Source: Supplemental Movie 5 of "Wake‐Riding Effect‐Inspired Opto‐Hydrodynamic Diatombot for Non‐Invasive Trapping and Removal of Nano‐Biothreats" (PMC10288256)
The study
The authors use a scanning 1064 nm optical tweezers beam to rotate and steer a non-motile, three-armed diatom, Phaeodactylum tricornutum (arms about 7.9 µm long), and test how the light and the flow around it act on small contaminants such as viruses, bacteria and mycoplasmas in cell cultures.

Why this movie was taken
It is the mycoplasma test, done with a cultured mammalian cell present. A suspension of mycoplasma-contaminated human HL-60 cells was mixed with diatoms and put in a disc-shaped microfluidic chamber (about 100 µm wide, 50 µm deep). Single panel, greyscale transmitted light, no fluorescent marker. The HL-60 cell is labelled in white. Yellow arrowheads were added by the authors, frame by frame, at mycoplasma positions, because such small objects are hard to see; they are not signal. Stated laser settings: 50 mW, 8 kHz scanning. Recorded at 60 frames per second; playback speed is not stated. Scale bar 10 µm.

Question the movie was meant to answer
What happens to the mycoplasmas, and to the HL-60 cell, when the laser-driven diatom is operated in the same chamber?

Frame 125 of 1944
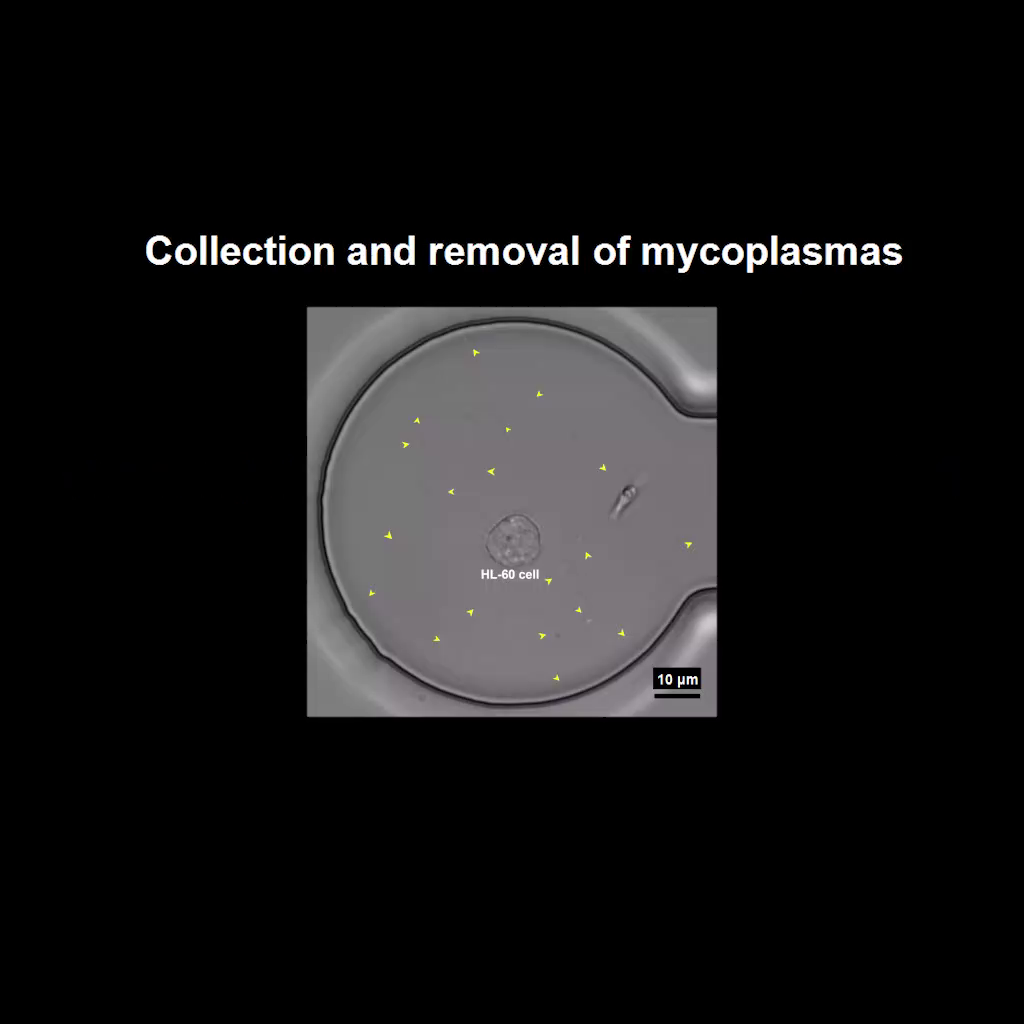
Three kinds of cell share this chamber, and only the diatom is meant to be driven. The HL-60 cell, a human promyelocytic leukaemia cell that normally grows in suspension, is rounded, about 12 µm across, with a continuous outline and granular cytoplasm, so it looks intact. The mycoplasmas are wall-less bacteria, typically a few tenths of a micrometre wide, that live off host cells and often go unnoticed in culture. They barely show in transmitted light, so their positions rest mostly on the authors' roughly nineteen arrowheads. These are spread through the chamber, some near the HL-60 cell, with no cluster at the diatom; bacteria this small should wander by Brownian motion.

The diatom lies between the HL-60 cell and the chamber's opening. It appears as a short refractile rod rather than three spread arms, so it is probably tilted or edge-on. Its silica-poor, organic-rich wall and cell contents refract light enough for a laser to hold and turn it; it has no motility of its own. Whether it is already rotating cannot be told from one frame.

The experiment asks whether flow from its rotation, together with optical forces, can gather dispersed mycoplasmas and carry them off without displacing or damaging the much larger HL-60 cell.

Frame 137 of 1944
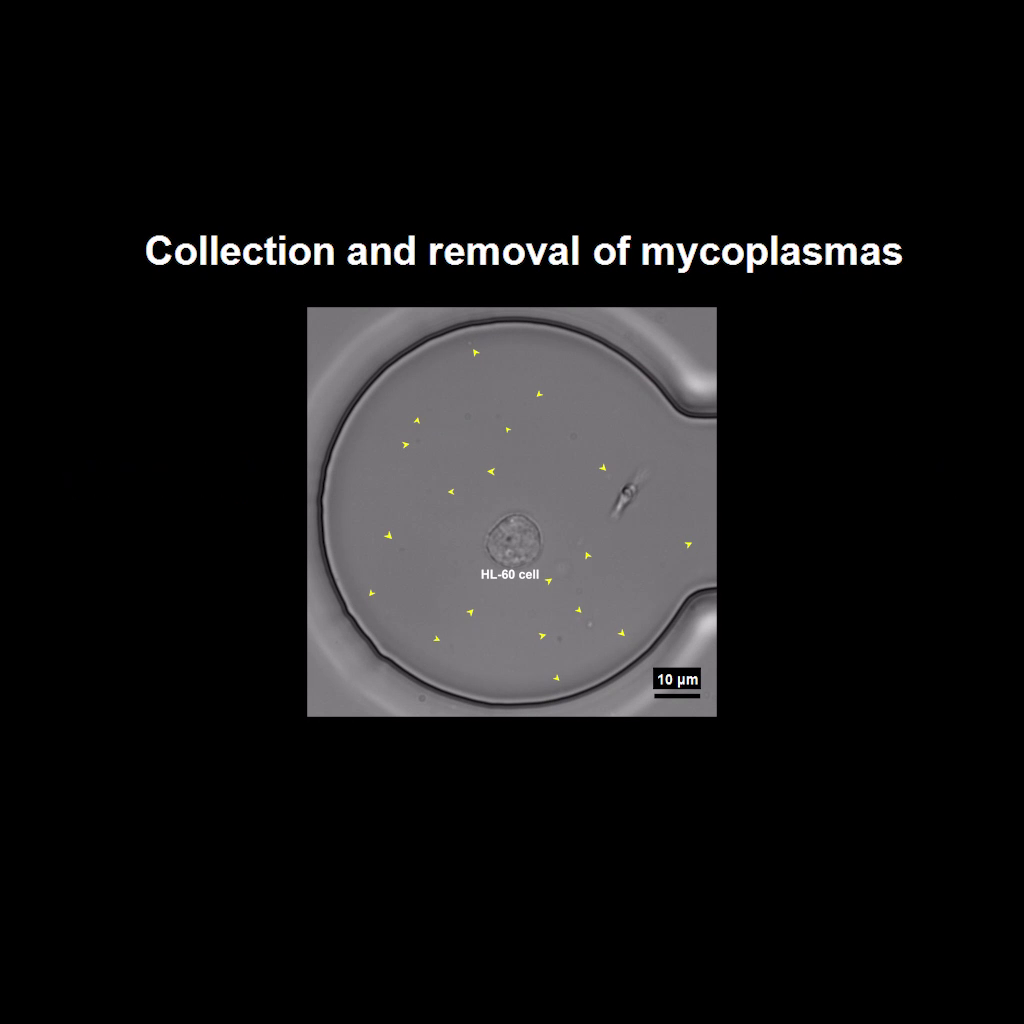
The system is effectively at rest over this interval, about 0.2 s if playback is in real time. The diatom keeps the same position and tilt, so it is not visibly rotating, and the HL-60 cell keeps its outline and its pattern of granules and vacuole-like bodies. The marked mycoplasma positions do not shift either, and a few faint specks stay put. Free bacteria of this size would be expected to diffuse up to about a micrometre in that time, so this is probably a held opening image. It is no evidence that the mycoplasmas are immobile or stuck.

Video compression is lighter now, and it reveals more of the diatom: thin, faint projections continue beyond its refractile centre. The earlier "short rod" therefore understated its length; these are probably arms tilted partly out of focus, in keeping with the three-armed form. No capture or driven flow is visible yet, so this serves as the pre-operation baseline.

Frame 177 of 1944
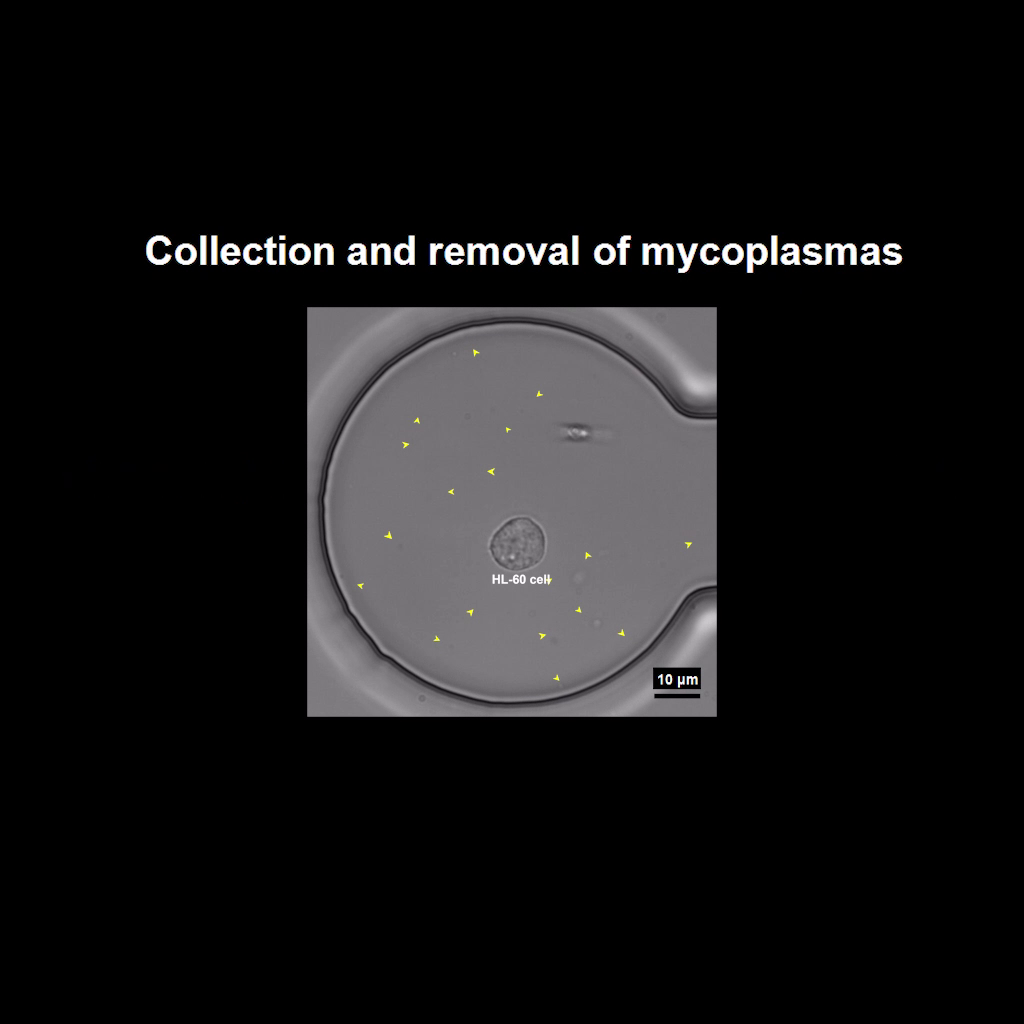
The tweezers now carry the diatom round a circle, and it appears to have collected its first mycoplasma. After a short further hold, which supports a held opening image, the diatom runs about one and a half counterclockwise circuits roughly 8–10 µm in radius between the HL-60 cell and the opening. One circuit takes about sixteen video frames. The drive is therefore a repeated orbit whose centre can be moved, and the diatom does not dart from target to target; a non-motile cell cannot do this, so the scanning beam is steering it.

The mycoplasma marked nearest the diatom lies inside this circuit. Its mark shifts about 9 µm, comes to lie on the passing diatom and then vanishes, as expected if flow or optical forces drew it in; contact is not resolved. The other marks stay almost fixed, and one near the far wall shifts about 2 µm, perhaps by diffusion.

The HL-60 cell drifts only about 1 µm and keeps a continuous outline. Its granules look darker, probably because focus changed.

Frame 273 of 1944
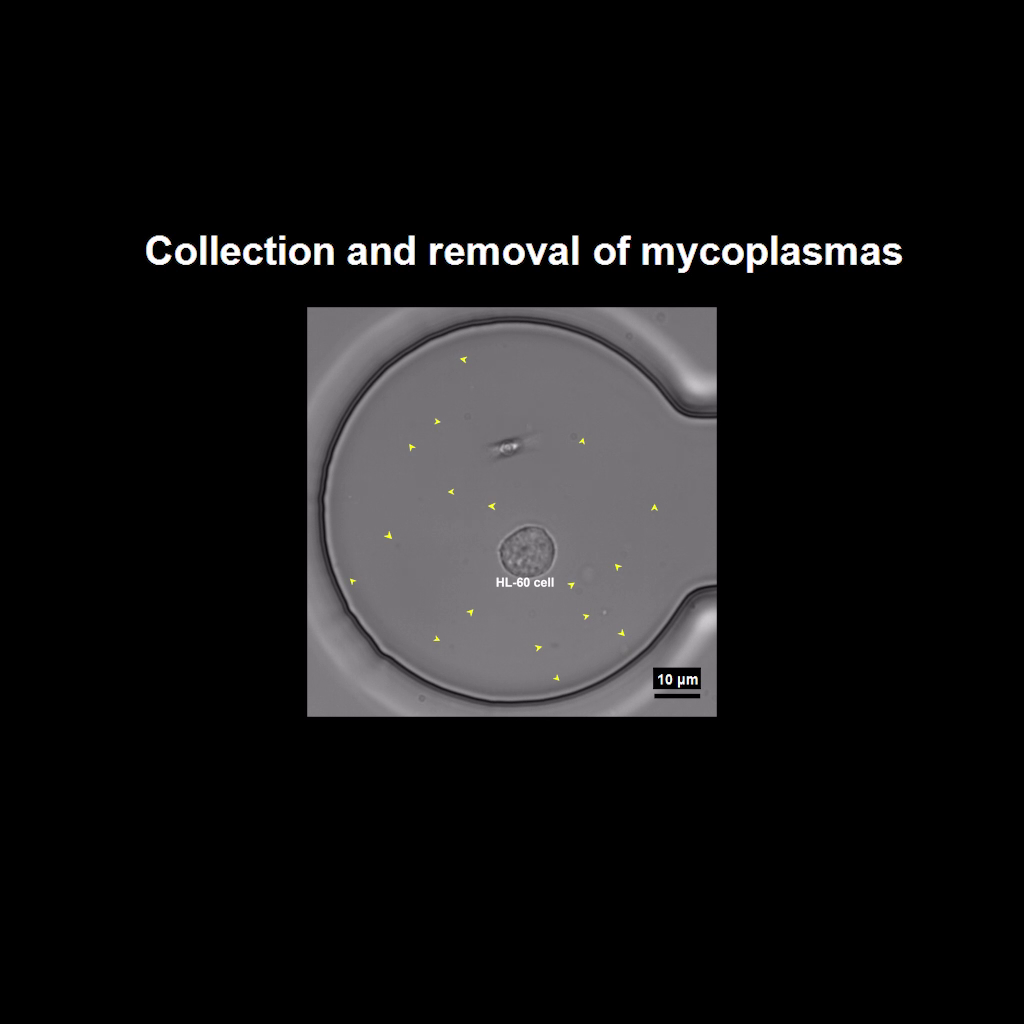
The circling diatom stirs much of the chamber and appears to take a second mycoplasma. It completes about six counterclockwise circuits while the laser moves their centre some 20 µm, away from the opening and toward the side across from the HL-60 cell. Bacteria just outside the circuit are carried the same way. One that starts beside it travels more than half a turn around it, ending on the opening side, while the diatom laps it several times. The orbiting diatom therefore probably drags a slower ring of fluid with it; spinning about its own axis is not needed to explain the flow.

Another bacterium is carried along the outer edge on the far-wall side, and its mark then disappears, cutting the total from eighteen to seventeen. The diatom came within about 6 µm in the frames, so capture is plausible but contact is unresolved.

Marks beside the HL-60 cell and near the opening also shift counterclockwise. Some far-wall shifts do not fit and may reflect diffusion or stepwise marker placement.

The HL-60 cell drifts nearly 3 µm, mainly toward the opening, as this flow predicts, with its outline intact.

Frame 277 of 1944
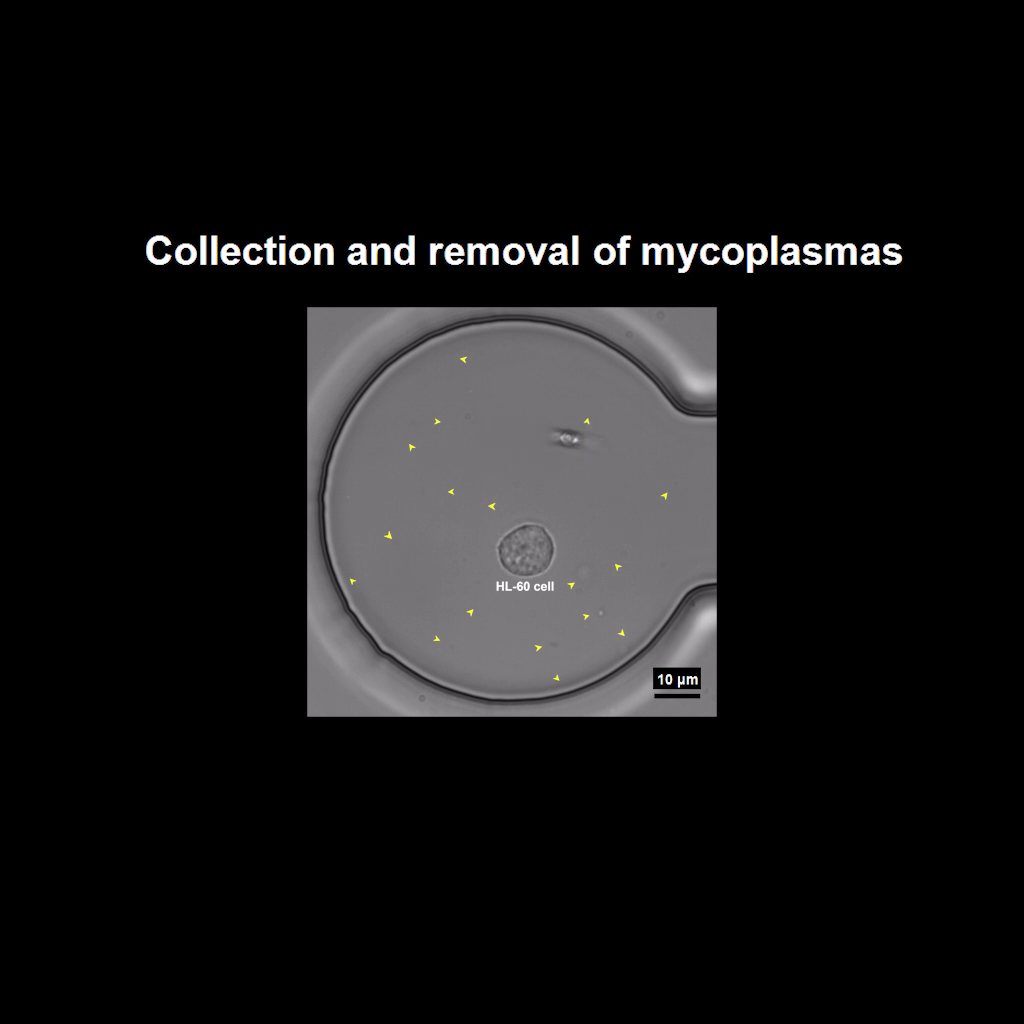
The diatom covers about another quarter of its counterclockwise circuit, passing along the HL-60-facing side from the far-wall half to the opening half. It is not chasing the bacterium on the opening side: the circuit's centre has hardly moved, so the shrinking gap between them is simply the diatom coming round. Its visible axis tilts by roughly 25° as it goes.

That bacterium shifts about 4–5 µm and a second one, farther toward the opening, shifts about 3 µm. Both move counterclockwise around the circuit, fitting fluid dragged along by the orbiting diatom. The other fifteen marks hold still, including one near the HL-60 cell. Since the authors move marks in steps, a still mark does not prove still fluid.

The count stays at seventeen. The HL-60 cell hardly moves in so short a time and stays rounded with an unbroken outline.

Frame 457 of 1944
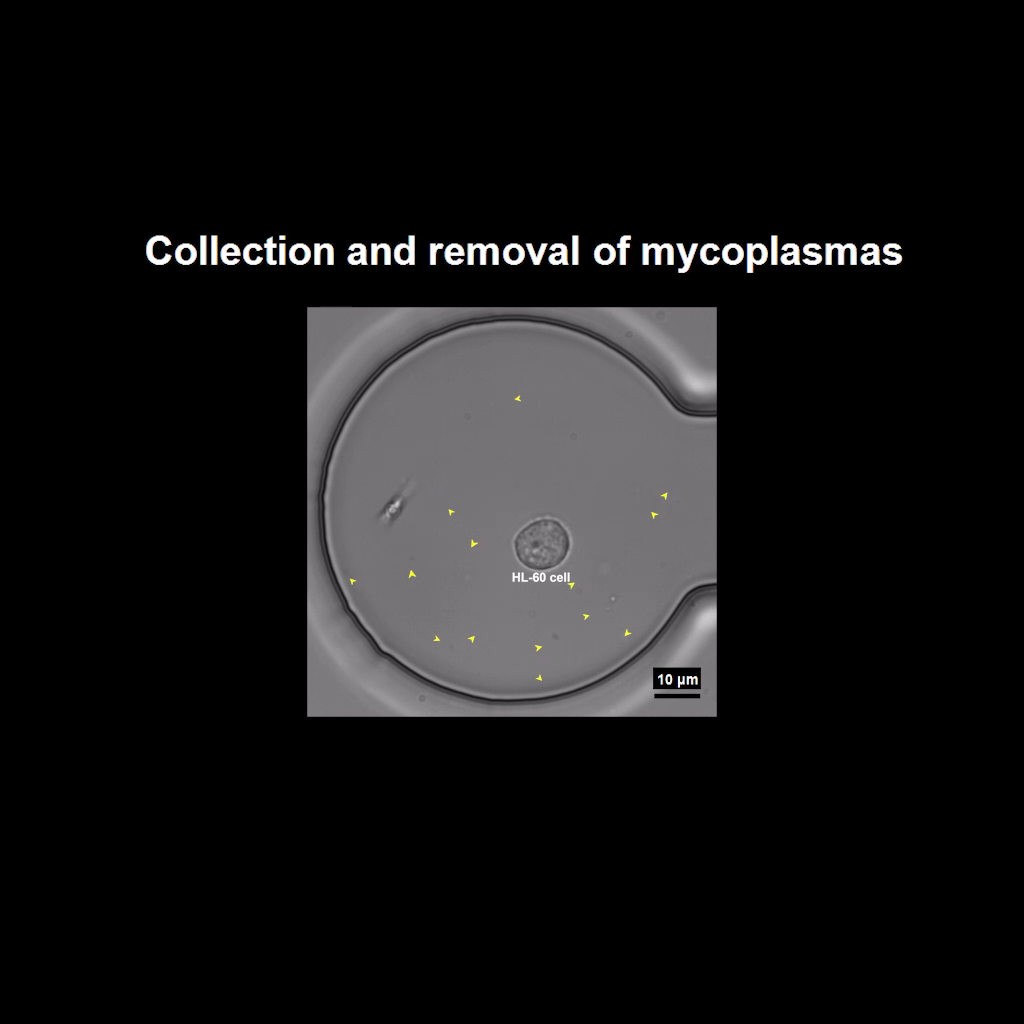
The laser moves the diatom's circuit across to the side away from the opening, and three mycoplasmas appear to be taken, cutting the marked total from seventeen to fourteen. About eleven circuits pass here, their centre going toward the far wall, partly back, then on again. The first loss is a bacterium carried counterclockwise to the circuit's outer far-wall edge. The second is more telling: a bacterium probably swings from the far-wall side round the HL-60-facing side, moves inward and is lost near the middle of the circuit. The third travels round the opening side and the far edge before it disappears about 5 µm from the diatom. Capture thus often follows a lap in the dragged fluid, although close neighbours make identities uncertain and no cargo is visible on the arms.

Bacteria that are not taken also move mostly counterclockwise. When the circuit nears the far wall, one there swings about 10 µm around it. A few marks near the chamber edge do not fit.

The HL-60 cell drifts roughly 4 µm toward the opening, probably in this flow, with its outline intact.

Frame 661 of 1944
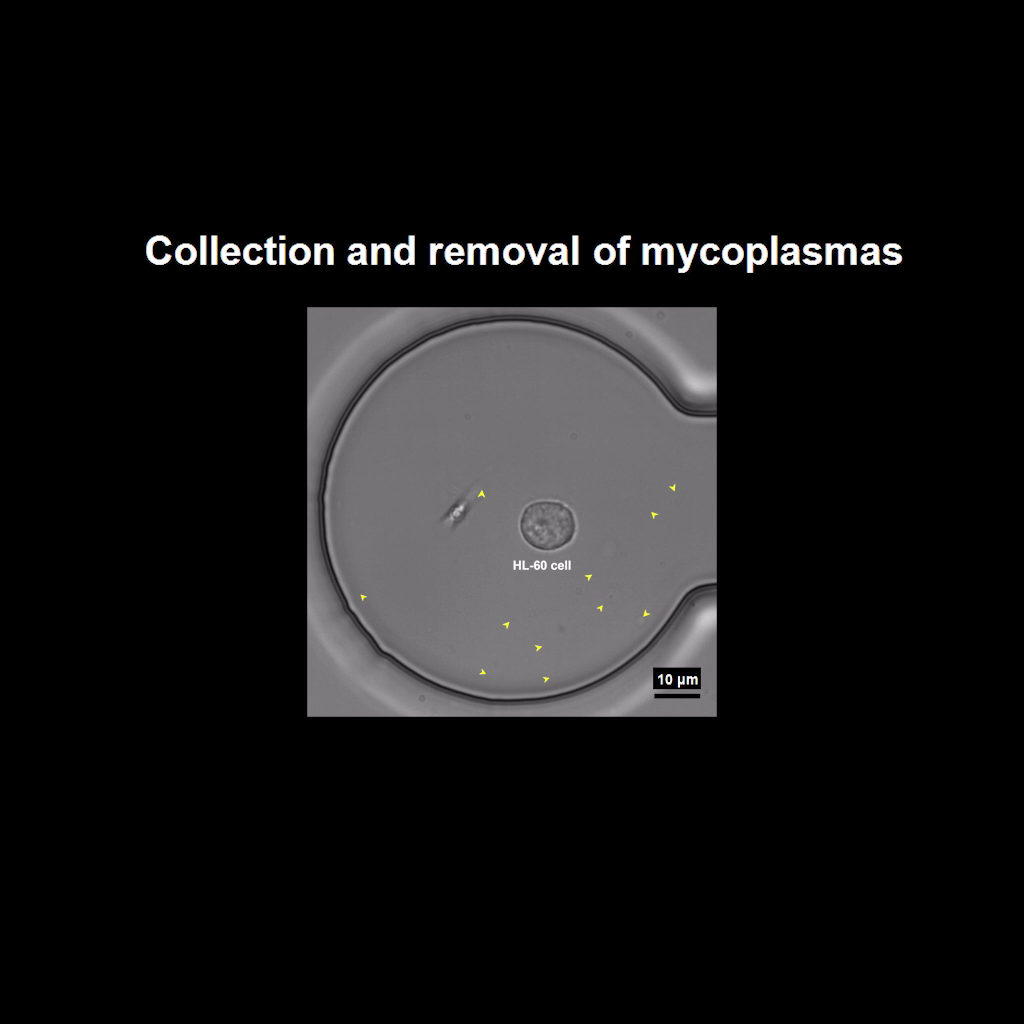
The circling diatom keeps clearing the side of the chamber away from the opening, and the marked mycoplasmas fall from fourteen to eleven. Over about twelve circuits the centre goes toward the wall, then back past the HL-60 cell's far-wall side. One mark is lost at the circuit's edge as it arrives. A second, carried counterclockwise along the wall-facing edge from the far wall, is lost close to the diatom's track. A third, long isolated on the opening side, is carried across the top of the circuit, on the side across from the HL-60 cell, and down its far-wall side before disappearing about 6 µm from the diatom.

Another bacterium makes almost a full lap round the circuit and comes back near an arm tip, still free. The flow can therefore deliver a bacterium repeatedly before anything holds it.

Most remaining bacteria shift counterclockwise, by up to about 12 µm, even beyond the HL-60 cell. Two near the opening stay fixed, perhaps stuck to a surface or simply not re-marked.

The HL-60 cell drifts about 4 µm in the same sense. Its outline stays continuous, with no blebbing or swelling visible, so displacement is the only evident effect so far.

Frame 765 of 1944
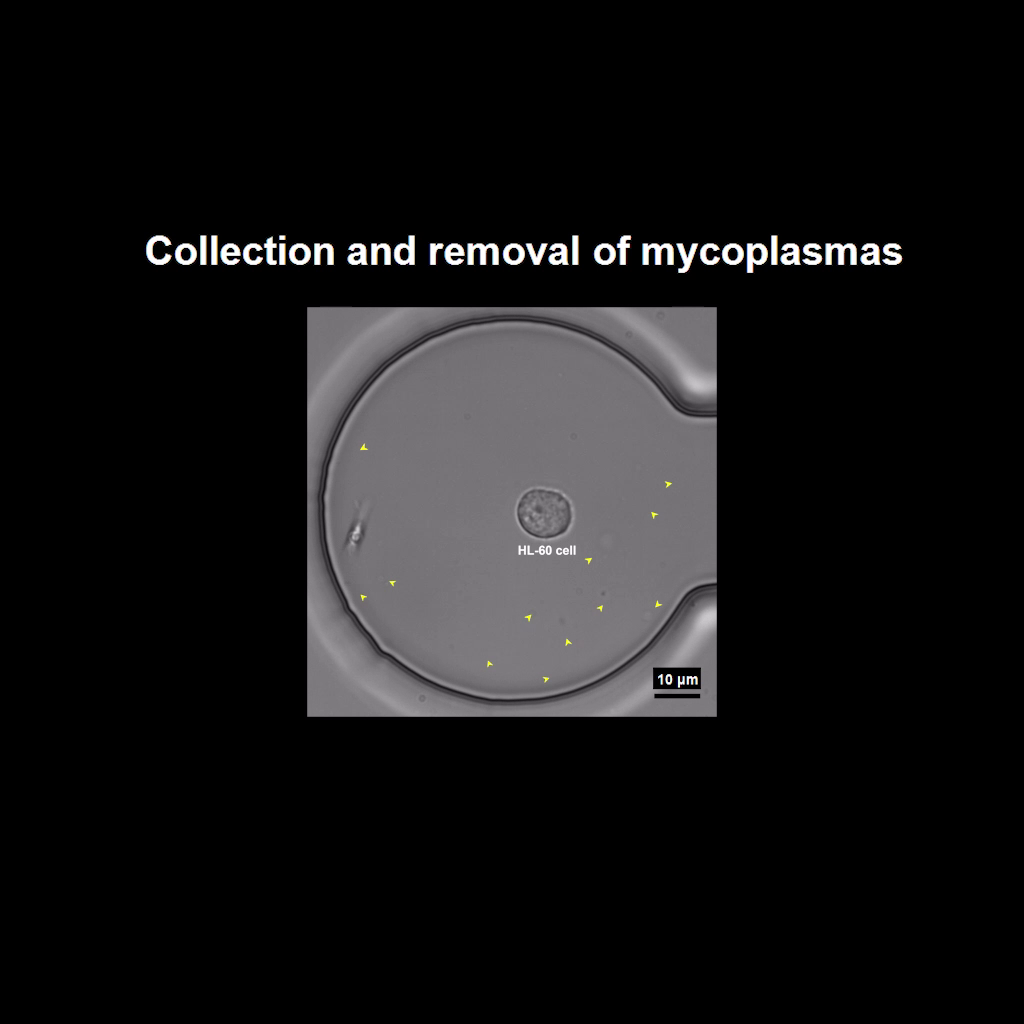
The circling diatom makes no evident capture over this interval, and the marked mycoplasmas rise from eleven to twelve. The laser moves the circuit about 12 µm toward the far wall over roughly six circuits. The bacterium waiting at its edge is not taken, even though the diatom passes it repeatedly. It is carried about 30 µm counterclockwise, over the side across from the HL-60 cell and down toward the far wall. Overlap with an arm in the image is therefore weak evidence for capture, since the two may sit at different depths.

The extra mark appears suddenly about 13 µm from the diatom, just outside the circuit and away from the far wall. A captured bacterium may have been shed, or an uncounted one may have drifted into focus, so the count is not a strict removal tally.

Several bacteria near the wall on the HL-60 side shift 2–6 µm counterclockwise, while others stay fixed. The HL-60 cell drifts about 3 µm in the same sense, its outline unbroken.

